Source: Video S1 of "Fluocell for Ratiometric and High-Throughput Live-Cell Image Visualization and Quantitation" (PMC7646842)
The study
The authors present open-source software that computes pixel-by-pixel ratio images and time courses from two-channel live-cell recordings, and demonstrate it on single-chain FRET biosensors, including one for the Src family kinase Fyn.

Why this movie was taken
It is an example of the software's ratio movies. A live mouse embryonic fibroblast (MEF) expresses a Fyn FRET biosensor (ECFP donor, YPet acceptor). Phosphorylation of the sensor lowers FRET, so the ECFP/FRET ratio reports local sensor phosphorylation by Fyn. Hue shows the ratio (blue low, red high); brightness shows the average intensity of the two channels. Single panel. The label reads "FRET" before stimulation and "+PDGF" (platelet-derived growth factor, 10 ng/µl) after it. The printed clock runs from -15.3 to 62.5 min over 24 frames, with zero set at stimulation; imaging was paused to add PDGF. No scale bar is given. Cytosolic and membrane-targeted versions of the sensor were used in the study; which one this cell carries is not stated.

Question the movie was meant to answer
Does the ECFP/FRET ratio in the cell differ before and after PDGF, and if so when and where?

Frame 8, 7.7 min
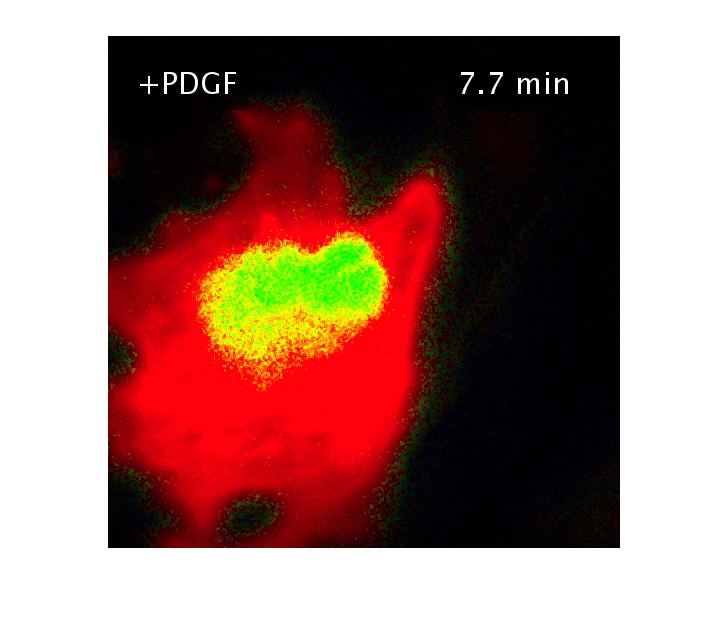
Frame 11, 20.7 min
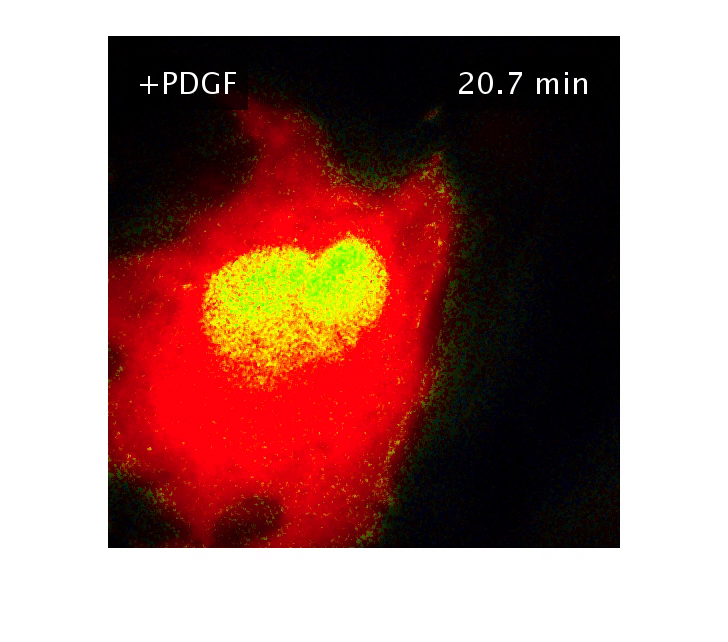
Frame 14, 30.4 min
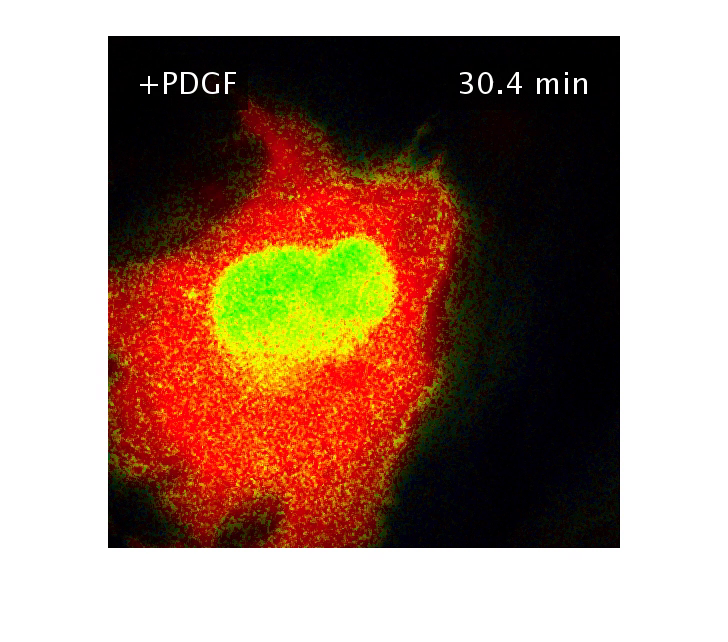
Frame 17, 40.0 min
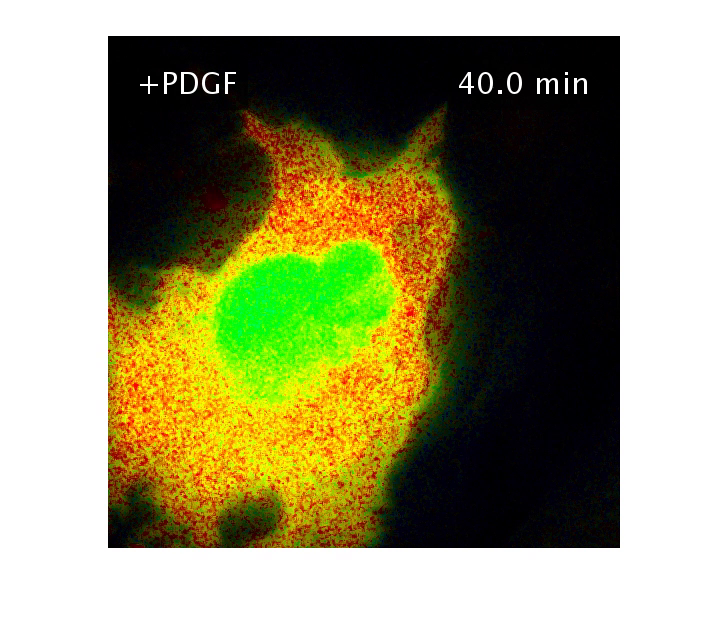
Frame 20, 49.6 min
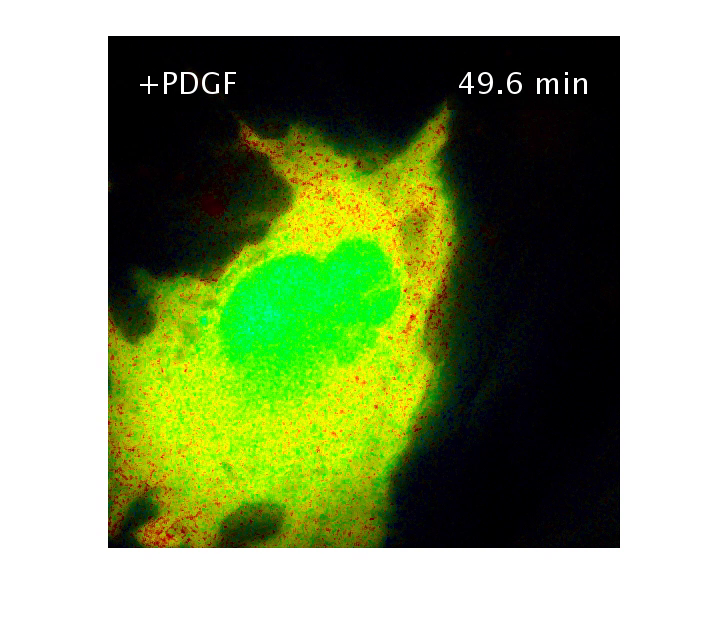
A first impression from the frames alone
The two lobes of the centre swap rank: the smaller lobe lags on the rise and may lag on the fall. Seen: before PDGF and at 4.5 min, the lowest ratio in the centre lies in the part that later forms the larger lobe, on the side away from the former bright lobe. At 7.7 to 14.1 min the smaller lobe and the adjoining notch are lowest, while the outer part of the larger lobe is already higher. From about 33 min the order turns back, and by 49.6 to 62.5 min the minimum is again in the larger lobe. Inference: one fixed optical offset cannot easily give an order that reverses twice. A smaller lobe that follows the cytoplasm more slowly both up and down would give this order. That could happen if two nuclei, or two nuclear compartments, exchange sensor at different rates or differ in kinase and phosphatase activity. The main alternative is a change in how much bright cytoplasm lies above or below each lobe, because focus and cell shape also change. The notes treat the centre as one region.

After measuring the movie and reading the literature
Nuclear lobes' brief rank swap: probably overlap
In the one cell filmed, the two lobes of the nuclear area briefly change which looks less activated after growth factor, but much of the difference is a gradient crossing both lobes, so shifting overlap with bright cytoplasm is likelier, though unproven, than two nuclei responding at different speeds.

This rests on one cell in one movie, and the cause is untested: without a z-stack, a non-phosphorylatable sensor or a DNA stain, neither overlap nor two-nuclei kinetics can be proved.

The fibroblast's nuclear area is notched into a larger left lobe and a smaller upper-right lobe. The first reader saw the lobes exchange rank twice and proposed a small lobe that lags both up and down.

The exchange is visible in lobe averages. Small minus large is slightly positive in 7 of 7 frames to 4.5 min (+0.009 to +0.020 on a 0-1 index), negative in 6 of 6 frames from 7.7 to 27.1 min (-0.071 to -0.008), and positive in 11 of 11 frames after. ROIs are unclipped. The starting difference is tiny and could be a fixed offset.

Much of the negative phase is not about lobes. A strong top-to-bottom gradient crosses both; the lower large lobe exceeds its upper part by about 0.11 at 7.7-14.1 min, the small lobe's halves differ by up to 0.085, and the two upper parts differ by only about 0.015, depending on placement. Comparing lobes on the same image rows leaves -0.045 at 7.7 min (52 of 52 rows negative) but only -0.023 to +0.007 from 10.9 to 27.1 min; matching by depth leaves all six frames negative. So the gradient explains much, not all, and a brief difference remains.

A slower fall is not established. Log-slope time constants are similar (about 44-47 min), although small-lobe top reached half-fall later (51.5 against 42.5-47.9 min), which goes the first reader's way. The rise is sampled by one step.

Cytoplasmic overlap is favoured at about 0.6. The large lobe's lower edge is 46-63 px wide and its upper edge 9-14 px in 17 of 17 frames, as if cytoplasm lay over or under one side. The low-ratio area grows about 40% from 14.1 to 36.8 min while focus and outline change. Against this, the lobe difference follows height and area in level (rho 0.88, 0.82) but not frame to frame (rho -0.17, 0.08), order stays reversed when margins look sharper, and brightness is saturated, so thickness is unmeasured.

The Supplement describes widefield projections focused at the bottom membrane and quantifies the outer cell layer. Fig. S4 shows this centre at two times without comment; Fig. S3F shows crossing ROI curves in another cell. Video S2 is unrelated. No matching report was found.

Verdict: the swap is partly confirmed, the two-nuclei reading is not supported, projection is likeliest but inferred, and a small rise lag is not excluded.

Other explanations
1. Two nuclei or lobes with different sensor exchange or kinase/phosphatase kinetics (about 0.15). For: 7.7 min row-matched difference (52 of 52 rows); small-lobe top at 0.77 of its peak rise by 7.7 min vs 0.80-0.85 in the large lobe; later half-fall in small-lobe top (51.5 vs 42.5-47.9 min). Against: one frame samples the rise; halves of one lobe differ more than the lobes do; similar log-slopes; late S-L scaled to cytoplasm contrast (0.12-0.20) is within about the pre-PDGF range (0.11-0.21 to 0.7 min, 0.06 at 4.5 min). Two nuclei are not shown.
2. A true gradient inside one notched nucleus, e.g. sensor entering from below (about 0.1). For: gradient decays over tens of minutes. Against: free protein usually mixes in a nucleus within seconds to minutes (established knowledge), and the edge asymmetry persists to 62.5 min.
3. ROI placement, tracking, display or compression (about 0.15). For: upper-lobe comparison is placement-dependent; row-matched differences after 7.7 min are near scatter; pre-PDGF placement unknown. Against: no clipped pixels in ROIs; outer-lobe difference survives 92-100% of placements at 7.7-20.7 min.
4. Fixed optical offset alone: cannot give the negative phase, could give the small positive baseline.

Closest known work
Nearest: PMC7646842 (source; opened, text passages, figures, supplement): same cell and movie; shows the notched centre at two times and crossing ROI curves in another cell; lobe order not analysed. Left as new: only the description of a brief lobe rank swap in one cell.
PMC4811573 (3D-3Way FRET; opened, passages): widefield blur mixes neighbouring volumes and out-of-focus cytosol obscures local FRET; same class of mechanism, no nuclear lobes or PDGF in the passages read.
PMC7000222 (FynSensor; opened, passages): PDGF raises Fyn signal in localised zones of U2OS cells, confocal; binding-type sensor, no nuclear lobes in the passages read.
PMC8376904 (FRET-Seq Fyn sensor, same substrate; opened, passages): no lobe comparison in the passages read.
PMC7215861 (nuclear Src review) and PMC7733460 (myonuclear transcript heterogeneity): not opened, search hits. Searches on nuclei sharing a cytoplasm gave no live kinase-reporter match.

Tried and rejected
Vertical gradient as the whole explanation: rejected, since the 7.7 min swap survives row matching. Height/area correlation as causal evidence: rejected, since it vanishes in first differences. Pre-PDGF automatic segmentation: masks ran into cytoplasm. Brightness as thickness: saturated. Global edge-sharpness score: did not track visible focus well. Quantitative lag model: cytoplasm clipped at 7.7-23.9 min and about half clipped at 27.1 min. Thumbnails of other cells: too small.

